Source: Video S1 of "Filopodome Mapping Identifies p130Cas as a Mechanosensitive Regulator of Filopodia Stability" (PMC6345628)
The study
The authors map where proteins linked to cell adhesion, and membrane phosphoinositide lipids, are located in filopodia, the thin actin-rich protrusions cells use to probe their surroundings. They mostly use human U2OS osteosarcoma cells in which filopodia are induced by expressing the motor protein myosin-X (MYO10).

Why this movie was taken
It follows up images of fixed cells with a live recording of one lipid, PI(3,4)P2. U2OS cells on fibronectin express GFP-TAPP-PH, a probe that binds PI(3,4)P2 (green), Lifeact-mTurquoise2 for F-actin (magenta) and MYO10-mScarlet, used to induce filopodia and mark their tips (red). Airyscan confocal imaging. Top left: merge. Top right: PI(3,4)P2 probe alone, with a yellow square. Bottom left: that square magnified. Bottom right: the same magnified region in false colour, apparently by probe intensity (scale not given). Scale bars 10 µm (top) and 5 µm (bottom). The printed clock runs from 00:00 to 06:54, apparently min:s; the related figure states one picture every 9 s, but the movie's own interval is unsure.

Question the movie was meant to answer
In live cells, how is the PI(3,4)P2 probe distributed along filopodia, and does this change over time?

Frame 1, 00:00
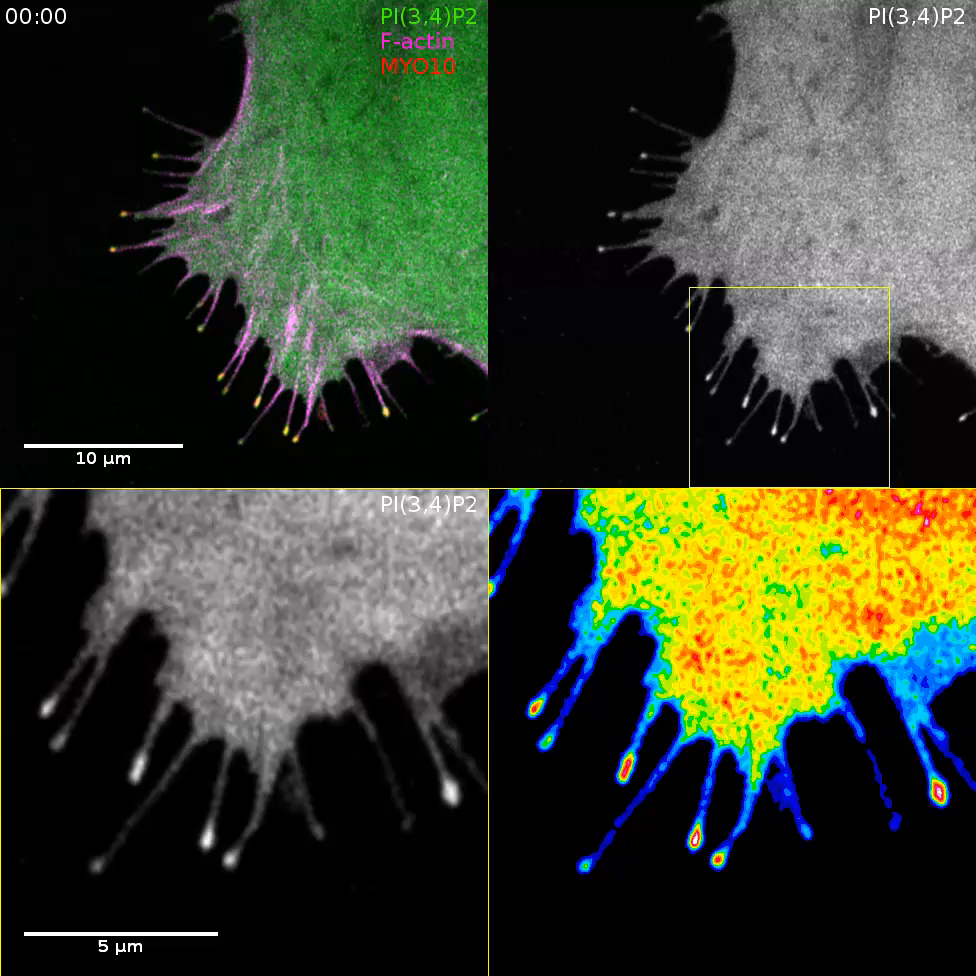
This U2OS cell is probing its fibronectin substrate with filopodia, each a parallel bundle of F-actin sheathed in plasma membrane. MYO10, expressed here to induce them, walks toward actin barbed ends and so gathers at the tips. In other work its PH domain binds PI(3,4,5)P3 and its FERM domain binds integrins, making the tip a place where lipid signalling, motor and adhesion can meet. PI(3,4)P2 is commonly made by 5-phosphatases such as SHIP2 acting on PI(3,4,5)P3, or by class II PI3-kinases. The recording asks whether this lipid stays at the tip as filopodia grow, stall and retract.

At the start, filopodia already fringe the cell edge, their actin cores in places continuing into bundles inside the cell. The PI(3,4)P2 probe is low along most shafts and rises sharply at many tips, where it overlaps MYO10. The tips are not equal: in the magnified region several match or exceed the cell body, while neighbours of similar length are only weakly enriched, so length alone does not set the level. The cell body's strong signal probably includes unbound probe in its thicker cytoplasm. A swollen tip could also hold more probe simply through extra membrane or volume, though the steep contrast with the shafts suggests real enrichment.

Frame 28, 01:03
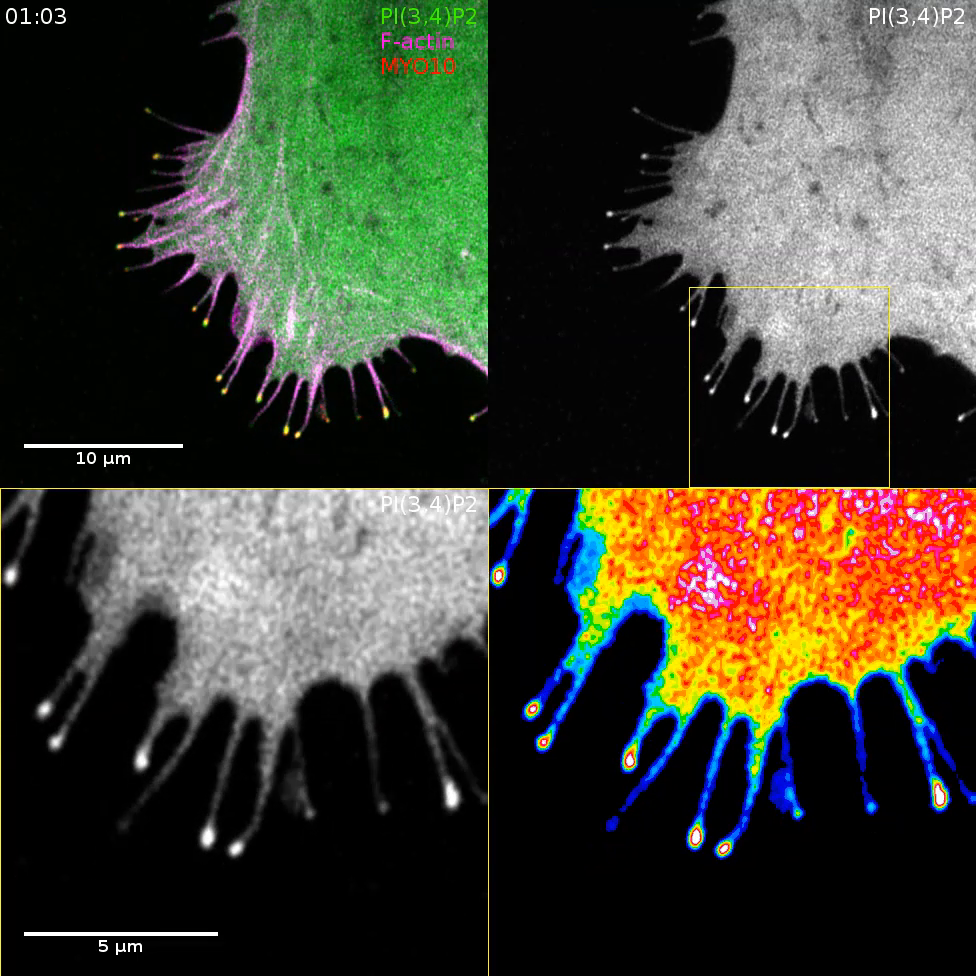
Filopodia that keep a strong PI(3,4)P2 tip mostly hold their position over this minute, while some weak-tipped ones draw back. One weakly enriched filopodium shortens by roughly 1.2 µm. Its tip keeps a steady, modest probe signal through most of the withdrawal, still about two-thirds of the cell body's level at 00:54, then almost disappears by 01:03, so here the loss follows the start of retraction. Lipid turnover at a failing tip could explain so abrupt a drop, but so could the tip lifting out of focus. Another faint tip also pulls inward, whereas the brightest tips barely move, perhaps because they are anchored to fibronectin; adhesion is not labelled.

One initially weak tip becomes clearly enriched without appreciable extension. Many other tips brighten too, but the cell body brightens with them, so part of this rise may reflect focus or probe level rather than new lipid.

Between filopodia, a thin, probe-poor sheet disappears on one side and an actin-rich, probe-poor veil appears on the other, fitting the idea that thickness contributes to the body signal.

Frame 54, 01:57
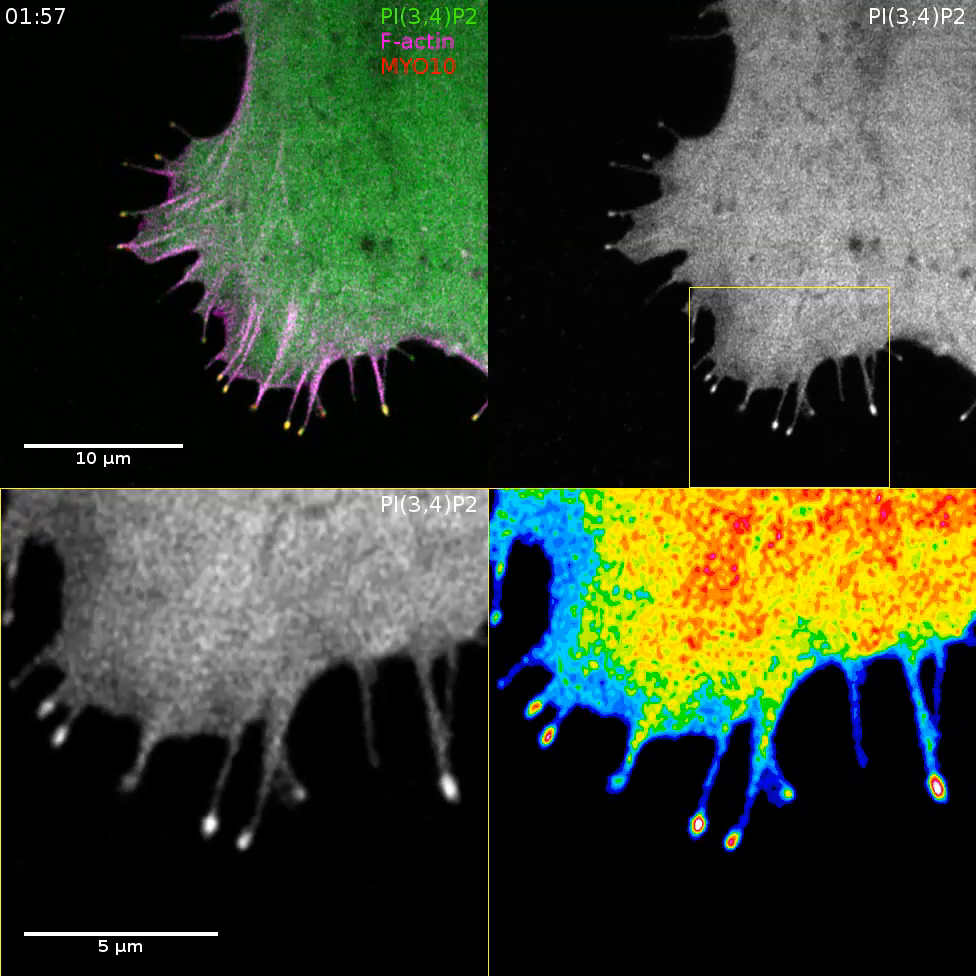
The cell advances by filling the gaps between its filopodia with membrane. A thin, probe-poor sheet, probably driven by branched actin, bridges a deep notch and moves its edge outward about 3 µm within a minute. The filopodial actin bundles persist inside the sheet as ribs, so these filopodia look shorter mainly because their bases are engulfed: several strong PI(3,4)P2 tips ahead of the edge move only a few tenths of a micrometre, as expected if they were anchored.

Tip enrichment is not fixed. The tip that had just lost its signal recovers it within 9 s, matching the cell body by 01:12 while pulling in about 0.6 µm, then weakens by 01:48, when the body is brighter, so a global signal change does not explain it. So sudden a loss and recovery is what a tip moving through focus would give, though local lipid turnover remains possible. Its strong-tipped neighbour is no longer separate by 01:48, perhaps merged or overrun by the sheet. Another weak-tipped filopodium retracts about 1 µm and loses its tip signal, yet a third brightens while pulling in slightly, so retraction and PI(3,4)P2 loss are not strictly coupled.

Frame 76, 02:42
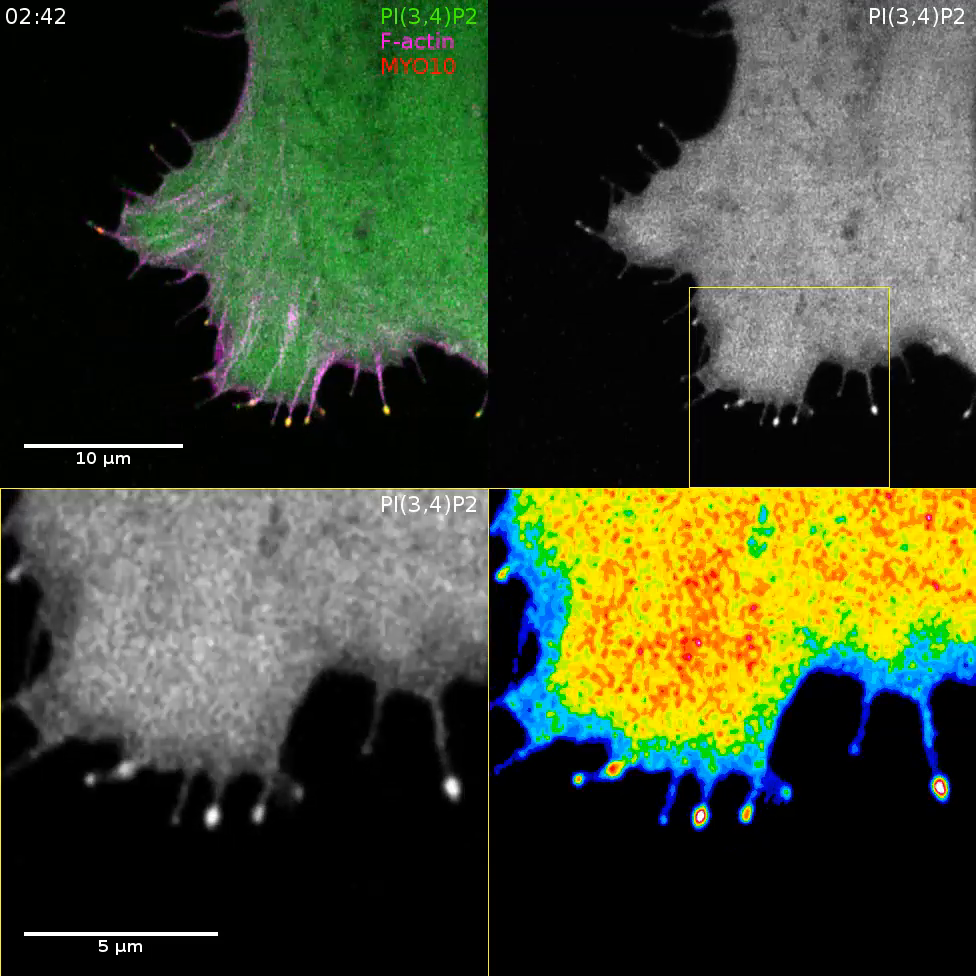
The cell thickens behind its leading sheet. Within 45 s the pointed lobe broadens and the thin veil in the magnified region gains probe almost to its edge, probably as cytoplasm flows in behind the actin-driven front. Advancing membrane again shortens filopodia from their bases: the most stable strong tip barely moves while the sheet climbs its shaft.

A strong PI(3,4)P2 tip does not guarantee anchorage. One is pulled back just over half a micrometre, mostly between 02:06 and 02:15, then holds, still enriched. Nearby, a pair of strong tips is reduced to one weak projection that swings outward. Neighbours stay bright, so local lipid turnover or tilting out of focus is likelier than a global drop. The reverse also happens: a weak stub at the lobe's front edge shows an enriched spot by 02:42, with a second spot beyond it along the edge.

By 02:42 a slender new filopodium has appeared with little tip probe, perhaps because enrichment follows later. On the pointed lobe, an extended filopodium carries MYO10 and probe together, with a weaker probe spot lacking MYO10 about 0.8 µm ahead. The tip is swinging, so exposures taken one channel after another could separate them; this does not show that motor and lipid levels differ.

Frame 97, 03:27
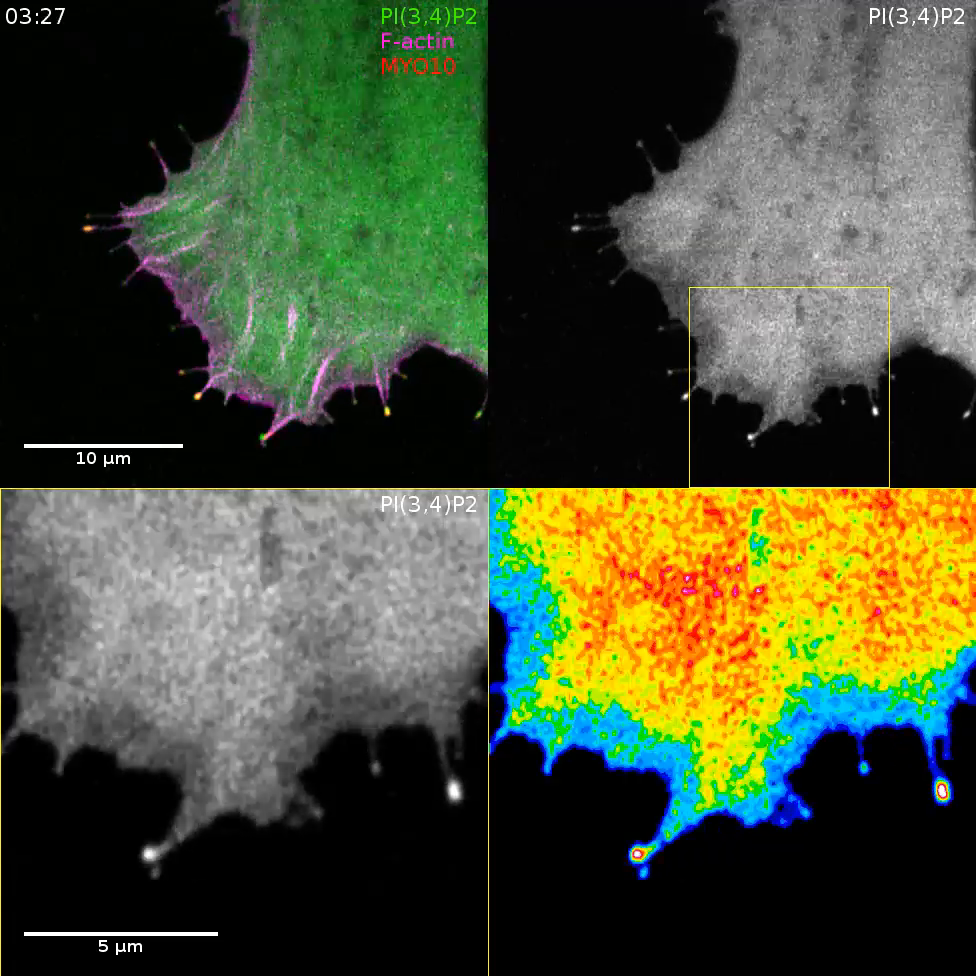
Strongly PI(3,4)P2-enriched tips can stall, move outward again, or sweep sideways. In the cluster below the lower lobe, two strong tips hold still until 03:00. By 03:09, as the sheet surges roughly 1 µm between their shafts, an enriched tip appears about 1 µm ahead and to one side, with a much fainter one beside it that brightens by 03:18. A probe streak remains near where the strongest tip stood, perhaps left along the shaft or marking a second filopodium. By 03:27 one bright tip remains with a faint spot just beyond it, so the filopodia have probably converged, though individual identities are uncertain. Their weak-tipped neighbour had already lengthened about 0.7 µm by 02:51 without gaining probe, so strong enrichment is not needed for extension.

At the lobe's left, an enriched spot carrying MYO10 travels about 2.5 µm along the cell edge between 02:42 and 03:00, apparently a filopodium sweeping flat against it, then settles beyond the corner as a strong tip.

The new protrusion starts probe-poor and fills within about 20 s, supporting thin sheet first, cytoplasm later. Sheets also fill both flanking notches, while the most stable strong tip stays put, still bright.

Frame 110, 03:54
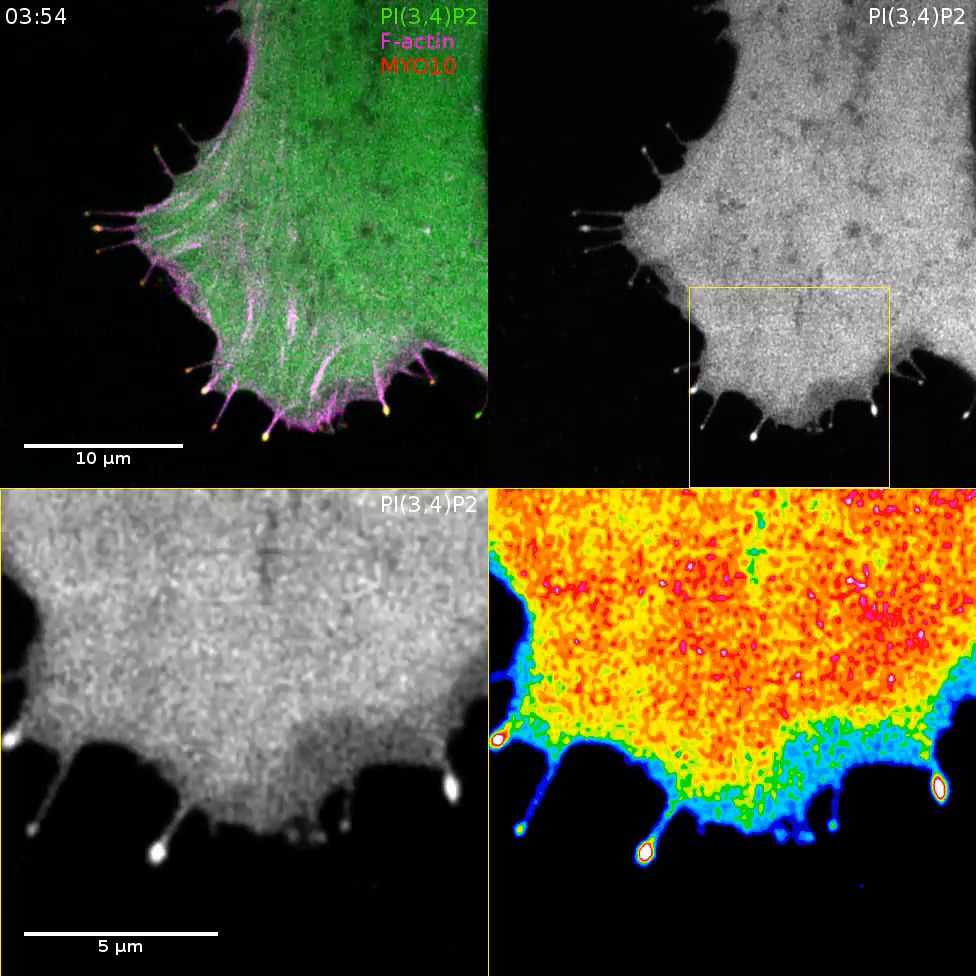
The filopodia now divide roughly into two groups: those carrying little PI(3,4)P2 grow, while strongly enriched ones hold or give ground. In the magnified region, two weak-tipped filopodia, one either side of the central strong tip, each extend about 1.7 µm in 27 s. MYO10 marks their tips but the probe stays modest, so fast growth probably relies on actin polymerising at the tip and needs little PI(3,4)P2. One brightens by roughly 40% at the end, more than the cell body does, so it may be starting to gain probe, although a small focus change could contribute.

The central strong tip jumps about 0.4 µm to where the faint spot lay by 03:36, becoming larger and brighter, which supports convergence. It then slips back a similar distance, still enriched. The stable strong tip beside it hardly moves, while one on the lower left is pulled in about 0.6 µm without losing its probe.

The thin sheets on the left flank and pointed lobe retreat up to about 1 µm, so some filopodia there look longer simply because their bases are uncovered. Beside the central strong tip, a sheet advances instead, so protrusion is controlled locally.

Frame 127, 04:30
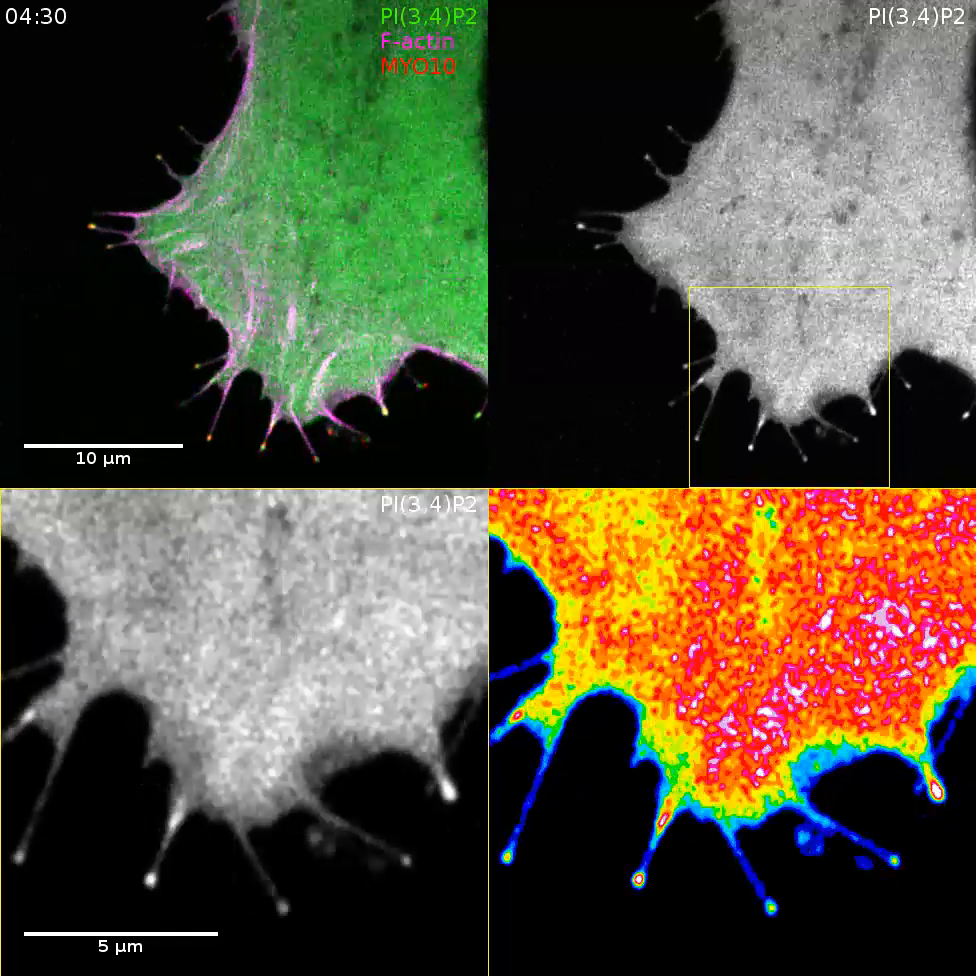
PI(3,4)P2-rich tips can launch new growth, which weakens the earlier split into growing weak tips and stalled strong ones. The central strong tip first creeps back about 0.6 µm by 04:21, still enriched. Nine seconds later, an enriched tip stands about 1.4 µm ahead, while a probe streak remains on the shaft where the old tip stood. A similar streak on the lower left has a faint-tipped filopodium extending beyond it. Actin has probably polymerised past a lingering lipid-rich patch; elsewhere, MYO10 filopodia relaunch from stalled tips holding integrin and vinculin [PMC5651867]. A second filopodium sliding alongside could look the same, and this does happen here: a faint-tipped neighbour swings about 2 µm until its shaft lies against the stable strong filopodium, whose own tip barely moves.

Two further filopodia emerge at 04:03–04:12 as the thin sheet around them collapses by about 1 µm, so retreat lengthens them as tip growth does. One swings sideways and loses its strong probe signal by 04:21. It stays weak when the cell body brightens again, suggesting local lipid turnover or loss of focus. Faint spots lie where the sheet edge had been, possibly membrane left on the fibronectin.

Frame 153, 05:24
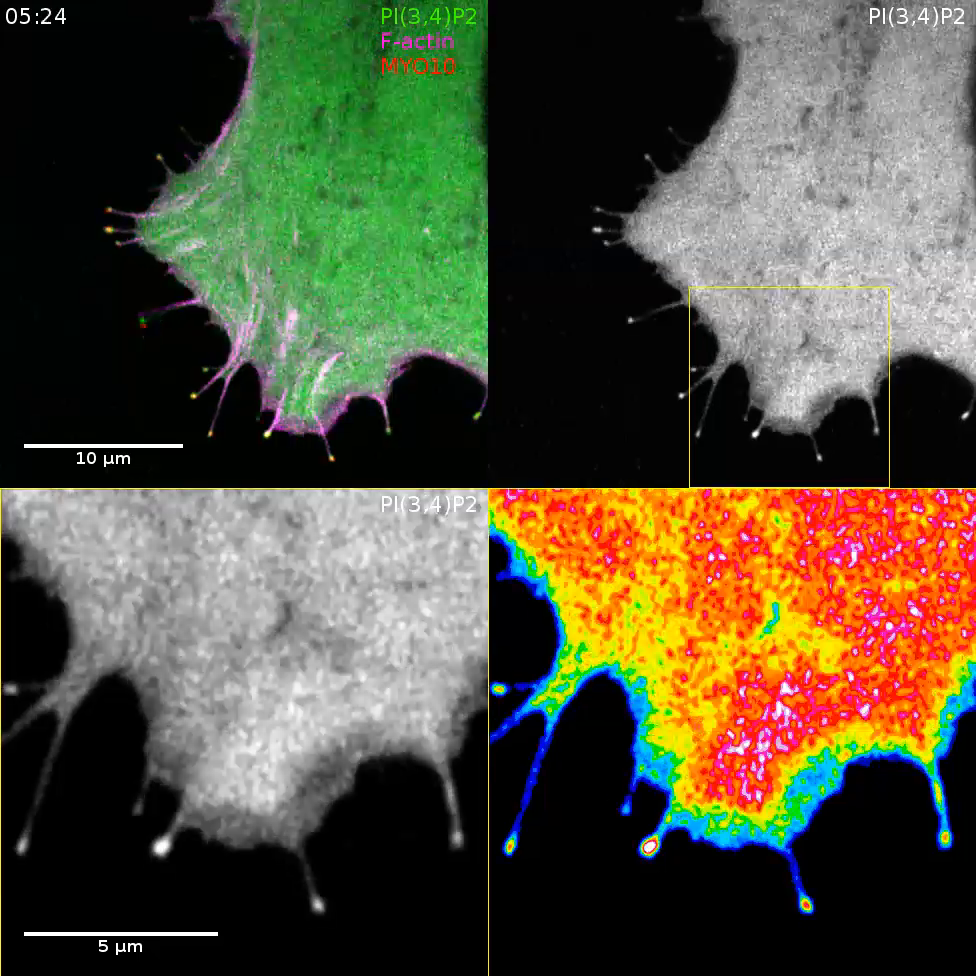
Beyond the most stable PI(3,4)P2-rich site, a faint tip now stands on what looks like the same shaft, so even there enrichment and stillness are only loosely linked. It appears by 04:39, lies about 1.7 µm past the old site by 04:57, then slips back slightly. The old patch fades along the shaft instead of travelling with the tip. Regrowth past a lingering patch could explain this, but one neighbour already lay alongside and a second, enriched-tipped one closes in by 04:39 and is gone by 04:48. The outer tip may therefore belong to a converging neighbour.

The central tip draws back about 1 µm over roughly 45 s yet becomes more enriched. Such steady withdrawal suggests rearward actin flow outpacing tip polymerisation, with lipid accumulating or probe concentrating as the tip returns. Two filopodia on the pointed lobe also shorten by about 1 µm, their tips still enriched.

One weak-tipped filopodium swings up against its neighbour and vanishes between 05:06 and 05:15 as a sheet fills the notch, probably absorbing it. Another sways sideways and gains tip probe relative to the body. A long filopodium now projects from the left flank and sweeps toward the pointed lobe; its slightly offset MYO10 and probe spots fit motion between channel exposures.

